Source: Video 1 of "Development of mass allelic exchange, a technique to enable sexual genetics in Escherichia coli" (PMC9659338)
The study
The authors build hybrids between two E. coli strains, uropathogenic UTI89 and nonpathogenic MG1655, to link genes to traits. One trait is the formation of "pods", large intracellular bacterial aggregates, in cultured human bladder epithelial cells (line 5637). Infected cells are given gentamycin to kill extracellular bacteria, then treated briefly with saponin, which is washed away before observation.

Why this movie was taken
It tests the UTI89 chu (heme acquisition) operon in MG1655. Left to right: UTI89, MG1655, MG1655 VC (presumably vector control) and MG1655 pChu (plasmid carrying chu). Each panel is a montage of all fields covering one well of a 96-well plate. Grey level is presumably GFP fluorescence from the bacteria; host cells are not separately marked. Brightness is scaled identically across fields, wells and times (gamma 2.0). Red boxes mark fields picked out by the authors. The clock runs from 1 to 8 h over 8 frames; its zero is probably saponin treatment, but this is not certain. Scale bar 1 mm.

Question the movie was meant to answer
How does the bacterial signal in each well change over time, and does it differ between the four strains?

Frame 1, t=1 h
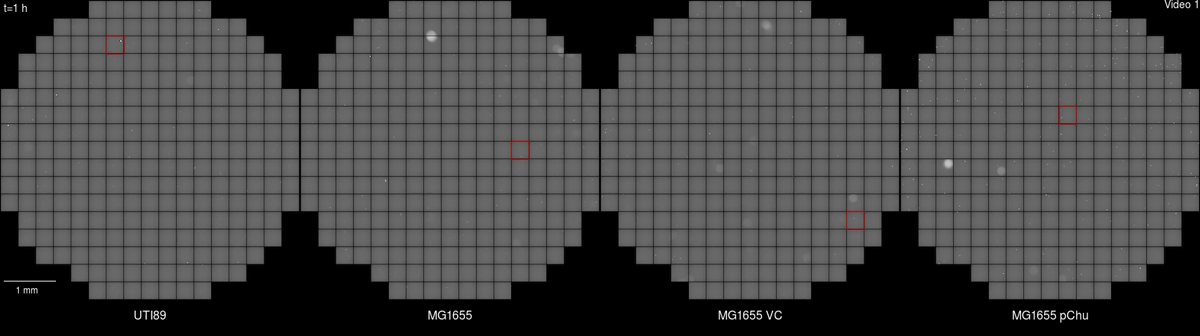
The system is a layer of human bladder epithelial cells carrying *E. coli* that survived gentamicin, which kills bacteria outside host cells but penetrates living cells poorly. In other work, uropathogenic strains enter bladder cells using type 1 pili, lie first in membrane-bound vesicles, and can multiply into packed aggregates if they reach the cytosol (PMC3965547). Saponin binds cholesterol and permeabilises membranes, so the brief treatment probably loosens the confinement of vesicle-held bacteria. Growth then depends on nutrients, and the host keeps iron scarce, much of it locked in heme. The chu operon encodes the ChuA outer-membrane heme receptor plus proteins for heme transport and use. MG1655 lacks chu, so the experiment asks whether adding it lets this strain grow into pods as UTI89 does.

At 1 h the infection is sparse: all four wells are near background, and UTI89 shows only scattered faint points, with one brighter speck in the boxed field. These are probably single bacteria or small groups, not pods. MG1655 pChu starts with several times more specks than any other well, roughly 75 against about 10 in each, so its starting load is probably higher. UTI89 has no head start over MG1655 or the vector control. The few large diffuse discs are probably out-of-focus material, not aggregates. No strain yet shows a clear growth advantage.

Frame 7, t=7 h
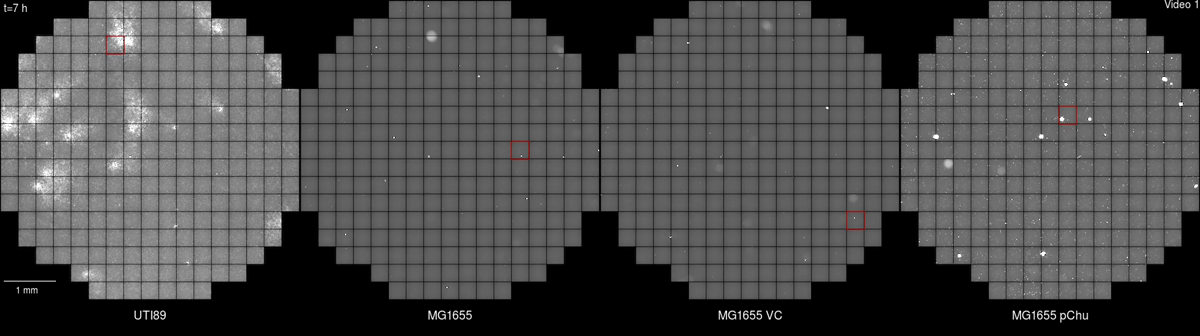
UTI89 has multiplied as compact foci and then spilled out of them, probably by filling host cells and escaping. Between 1 and 3 h its specks brighten into points about the width of one bladder cell, and most later clouds trace back to a speck already present at 1 h, so a few founders seeded them. From 4 h these points grow grainy haloes, which reach about 300 µm across by 5 h and 500–800 µm by 6 h, far wider than one cell. By 7 h a haze fills the whole well. Specks are densest beside the clouds and thin out with distance, which fits bacteria dispersing from them, though extracellular growth of gentamicin survivors would look similar.

MG1655 and its vector control gain only scattered points that brighten slowly, so some growth occurs without chu. In MG1655 pChu about a dozen foci roughly double in signal each hour and stay compact and intense at 7 h, consistent with packed pods; heme uptake may relieve iron limitation, although the larger starting load offers more founders. These foci have outgrown the size at which UTI89 began to spread, yet have no wide clouds. A faint haze and finer specks nevertheless appear across the pChu well by 7 h, no denser near the foci, so they may be mixed escapees or extracellular survivors.

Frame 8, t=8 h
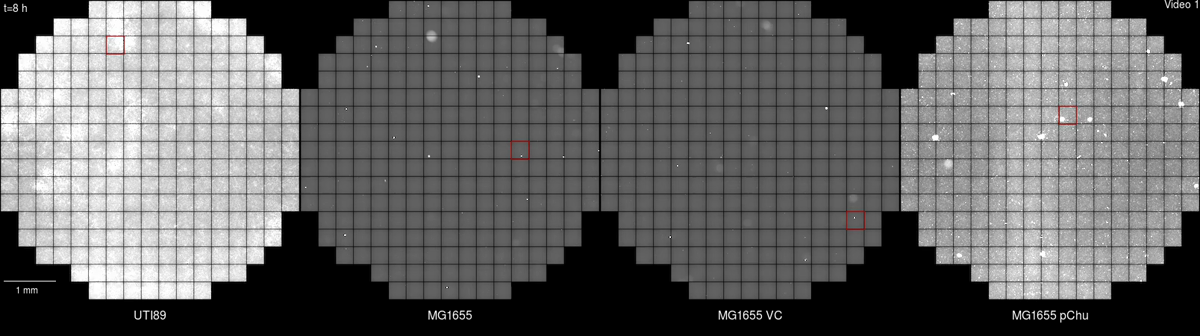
UTI89 has now overrun its well: the haze already present everywhere strengthens roughly three- to fourfold within an hour and swallows most of the cloud outlines. *E. coli* doubling every 30–40 minutes would produce such a rise, so bacteria that had already dispersed probably just kept dividing; a new burst of release is possible but not needed. Swimming or fluid mixing probably continues to even out the signal. The former centres remain only slightly brighter than their surroundings, partly because the display nears saturation, so their fate is unclear.

MG1655 pChu keeps its bright foci in place while the haze and fine specks between them increase even faster in proportion, roughly five- to sevenfold. That population is therefore also dividing quickly outside the pods. Its signal is almost as strong far from the large foci as beside them, so release from pods is not shown: escapees may have mixed through the medium, or extracellular survivors may have multiplied. MG1655 and its vector control show no haze, and their few foci only brighten slightly, so the vector alone does not produce this expansion. Chu probably lets MG1655 grow in this medium and in pods, though starting load could contribute.

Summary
*E. coli* that survived gentamicin probably sit inside bladder epithelial cells, and saponin probably loosens the vesicles holding them. Further growth then depends on nutrients, including scarce iron that chu can obtain from heme. At 1 h all four wells are near background with faint specks, several times more in pChu than in the others. UTI89 specks become compact, cell-sized points by 3 h, spread into grainy haloes from 4 h and into clouds hundreds of micrometres wide by 5–6 h, so bacteria have probably left ruptured cells. Haze fills the UTI89 well by 7 h and multiplies to near-uniform signal by 8 h. MG1655 and its vector control form only a few foci that brighten slowly to the end. MG1655 pChu forms about a dozen larger, compact foci that look like pods and roughly double hourly until about 7 h. A faint even haze also appears in the pChu well by 7 h and rises sharply by 8 h; bacteria released from pods or extracellular survivors could make it. Intracellular growth and host rupture are inferred, because host cells are unmarked.

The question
The movie answers this clearly for these four wells. UTI89 rises first (bright points by 3 h, haloes at 4 h, haze at 6–7 h, near saturation at 8 h). pChu follows, with bright foci from 3–4 h, faint haze at 7 h and well-wide signal at 8 h. MG1655 and vector control stay flat apart from a few slowly brightening foci. Chu therefore goes with more growth in MG1655, but does not match UTI89's timing or spread. Each strain is one well, and the larger pChu starting load weakens that comparison. Starting load does not explain everything: UTI89 starts with no more specks than MG1655, and in the study's companion movie a chu-deleted hybrid given back pChu overran its well although it began with fewer specks than the chu-deleted hybrid, which did not. Extracellular survivors could still contribute.

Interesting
1. MG1655 and vector-control foci hold their positions and keep brightening, by roughly a quarter to a third per hour in the later hours, while pChu foci roughly double. Growth without chu is thus slow rather than stalled, perhaps from iron limitation or host killing. Confidence is moderate, as foci are few and small. Adding heme or iron, with unsaturated imaging, would test this.

2. UTI89 foci begin to spread at about one cell's width at 4 h, whereas pChu foci are still compact when clearly larger at 7 h. UTI89 may therefore have extra factors for exit or dispersal, such as toxins or motility, rather than simply being further along. In the companion movie UTI89 without chu also forms foci that spread only hours later, so growth rate may matter too. Confidence is low to moderate. Host-membrane and death dyes, and toxin or flagellar mutants, would separate these.

3. Only about a dozen of the roughly 75 or more pChu specks become large foci by 7 h, and the later haze is not concentrated around those foci. Perhaps few bacteria reach the cytosol, plasmid expression varies, or many specks are extracellular. Confidence is moderate for the pattern and low for the cause. Tracking single founders with an outside-only antibody stain, vesicle-damage markers such as galectin-3 and a chu reporter would test these.

